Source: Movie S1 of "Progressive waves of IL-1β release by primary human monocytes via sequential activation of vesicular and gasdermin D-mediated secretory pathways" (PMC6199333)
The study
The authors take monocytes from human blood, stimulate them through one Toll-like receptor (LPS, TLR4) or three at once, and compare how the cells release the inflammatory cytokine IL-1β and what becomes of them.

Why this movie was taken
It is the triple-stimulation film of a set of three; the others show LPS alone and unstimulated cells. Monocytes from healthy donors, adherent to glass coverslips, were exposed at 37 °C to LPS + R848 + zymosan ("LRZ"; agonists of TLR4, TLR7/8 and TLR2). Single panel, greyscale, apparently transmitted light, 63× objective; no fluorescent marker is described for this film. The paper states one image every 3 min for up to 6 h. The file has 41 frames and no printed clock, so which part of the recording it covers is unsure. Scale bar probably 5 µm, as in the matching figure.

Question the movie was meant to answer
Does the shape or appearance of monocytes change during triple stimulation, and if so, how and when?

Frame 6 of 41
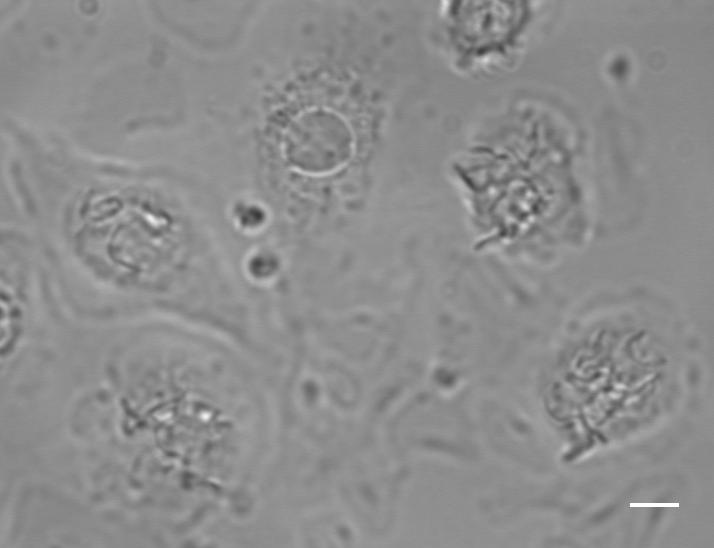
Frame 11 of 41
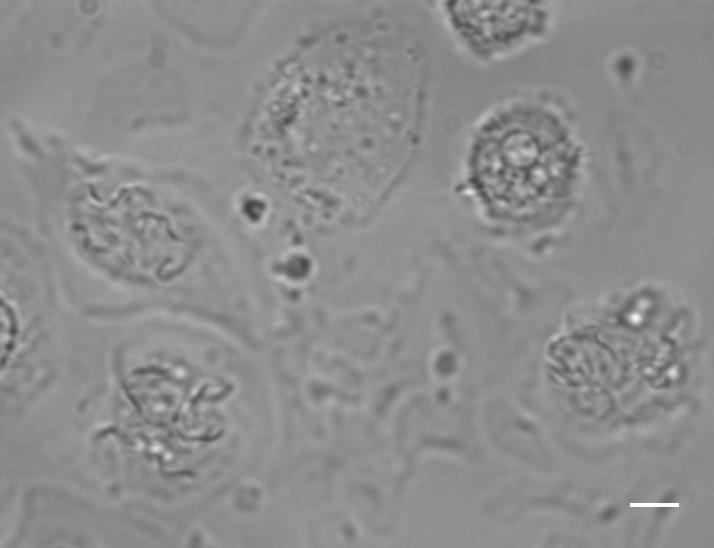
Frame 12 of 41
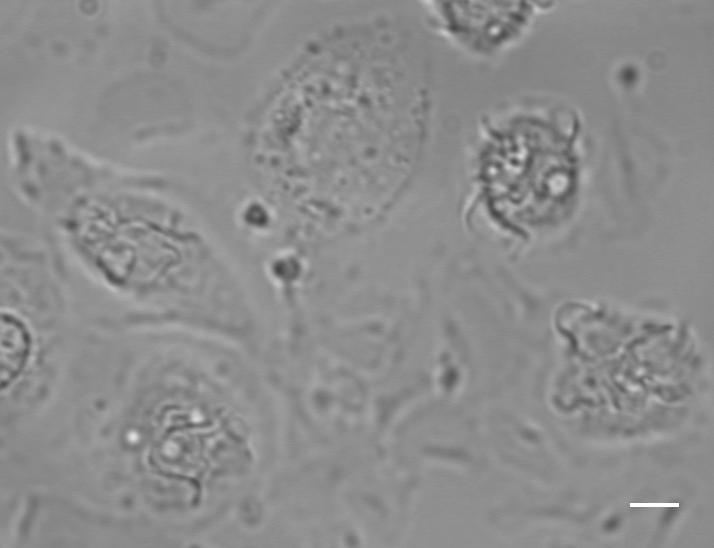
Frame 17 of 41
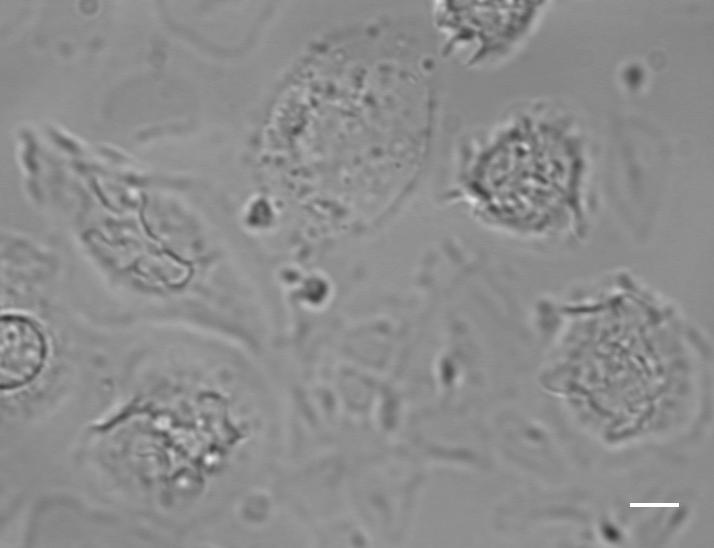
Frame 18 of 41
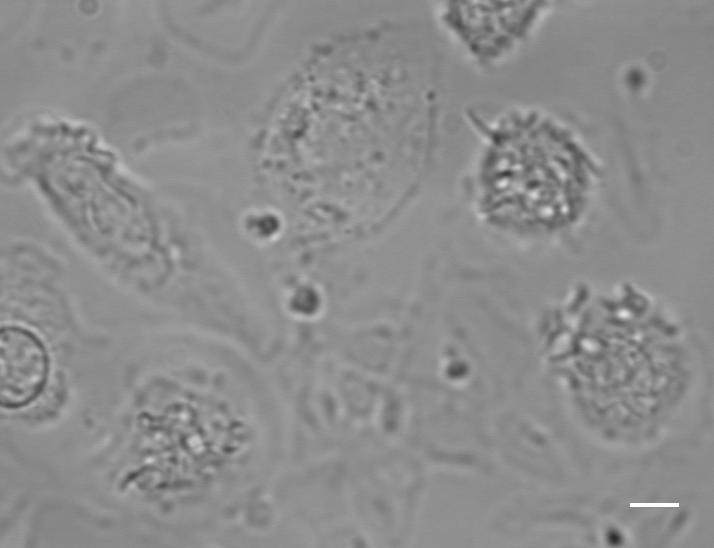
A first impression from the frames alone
The probable nucleus meets different fates in cells that seem to die in the same film. Seen: the upper-middle cell's round body goes from a dark-rimmed oval (frame 3) to a smooth circle (frames 5-6) and is gone at frame 7. The left cell shows an oval only at frame 36 and has lost it by frame 37. The left-edge cell keeps its round rim to frame 41 and its contents turn coarsely clumped from frame 34. Inference: in two cells the nuclear envelope may rupture or the chromatin decondense soon after leakage, while in the third the chromatin condenses inside an intact rim. That could mean two death modes, or one mode at different speeds. A vacuole or bubble instead of a nucleus is not excluded.

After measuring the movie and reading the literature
Probable nucleus vanishes as one monocyte bursts
In a film of overstimulated human monocytes, one of three bursting cells clearly loses the outline of a round body that is probably its nucleus, while the cell offered as a contrasting kind of death keeps moving inside and is not shown to be dying.

What decides the mechanism could not be tested: the film has no DNA, lamin or leakage marker and no inhibitor. What follows is about outlines and movement.

The first reader saw three fates of a probable nucleus. Three cells burst in this film: upper-middle, left, and an upper-right cell the reader did not list. Loss of a rimmed body is clear in one of the three.

In the upper-middle cell a dark-rimmed oval of about 6.3 um appears at frame 3, is a smooth circle of about 7.2 um at frame 6, and is gone at frame 7. Rim contrast drops from 20.5 to 9.5, the level found at random inside the same ghost. Granules and debris stay sharp, so whole-field defocus is excluded, but the rim had been fading and had turned from dark to bright, so a change of height or optical matching remains possible. The granules stop moving over the next frames.

The left cell's oval at frame 36 may be the nucleus or the contracted cell body. Its sharp rim is lost at frame 37, and a faint outline then enlarges. The upper-right cell shows a similar enlarging outline at frames 39-41, with no compact body first. These could be swelling nuclei or ballooning membranes.

The left-edge cell, the intended contrast, is not shown to be dying. Its granules rearrange between frames for about an hour (correlation 0.17-0.35, frames 19-38), while the ghost gives about 0.93 and faint empty background 0.67-0.94. Freshly burst cells also score low for a few frames, so this shows a cell that has not frozen, not proof of life. Its clumping is modest, and similar values occur at frames 12-16.

Movie S4 has three bursting cells: one ghost keeps a 6.4 um body for some 90 min, one loses its rim as it freezes, one is unclear. Rim contrast there overlaps background, so this rests partly on the images. Across both films: 2 of 6 lost, 1 of 6 kept, 3 of 6 unclear. The paper's propidium iodide panels show compact and broad stained areas, by eye, and the passages read do not discuss nuclei.

Nuclear rounding with condensation at lysis is known in pyroptotic macrophages, enlargement and decondensation in monocytes meeting Candida, and envelope tearing in neutrophils. This is at most a new case of a known kind.

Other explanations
1. One lytic death in which the nucleus persists but loses contrast or leaves the focal plane by flattening. For: contrast sign flips and falls over f3-6; transmitted light only. Against: nearby granules stay sharp, and no rim returns by f41 (a check sampled frames). About 35%.
2. Trap-like death with chromatin swelling to fill the cell. For: expanding smooth outlines in left and upper-right cells, broad PI areas. Against: no expelled DNA seen; outlines may be ballooning plasma membrane; one monocyte study found no traps with LPS or glucan particles. About 15-20%, overlaps with the best explanation.
3. Vacuole or bubble. For: no marker, bright rim at f5-6. Against: textured interior at f3-4, size, persistence in the S4 ghost. About 15-20%.
4. Whole-field focus or drift artefact. Drift about 19 px over f12-41 and slow background sharpening exist, but nothing changes at f6-7. Under 5% for the upper-middle cell; a plausible contributor to left-edge clumping.
5. Two death modes in this film, third cell condensing. Its needed premise, that the third cell is dying, is not met. About 10%.

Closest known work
Nearest: PMC6294780 (opened, passages). Live mouse macrophages in pyroptosis; nuclei round up and condense at membrane rupture. Same: rounding close to lysis. Differs: condensation, no envelope loss in the passages read; mouse, inflammasome toxins.
PMC5233719 (opened, passages): human monocytes with Candida; nuclei enlarge, lose lobes, chromatin decondenses, fills the cell and bursts out; not with LPS or glucan particles; caspase-1 inhibition did not stop it. Same: primary human monocytes, nuclear enlargement before rupture. Differs: DNA dye, living fungus, trap release.
PMC6138659 (opened, passages): neutrophils; lamin B1 layer tears, chromatin swells to fill the cell, then membrane ruptures. Similar sequence if our body is the nucleus; other cell and trigger.
PMC8732379 and PMC12350110: abstract openings only, leads on GSDMD and macrophage traps.
Left as new: only that rim loss and rim persistence may both occur among monocytes under multiple-TLR stimulation, from 3 clear cells.

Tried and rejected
Circle fit to the left-edge body failed at f25-26, 29, 36 and 39 and is unreliable before f16 (cropped). The contour tracer in upper-middle at f7-10 followed granules at null level, so those areas are not used as nuclear sizes. S4 kept rim (10.5-13.2) overlaps some null sites (3.5-11.8), and the S4 lost rim (8.5-11.3 at f38-41) lies in the same range, so contrast alone does not separate kept from lost in S4; that rests on images, constant diameter and the drop from 13.9-14.8 at f37. S4 lower cell ambiguous. PI areas judged by eye, no figure pixels in the sandbox. Whole-field focus change as cause of the f6-7 loss rejected. Low patch correlation as proof of life rejected, since freshly burst cells also score low.

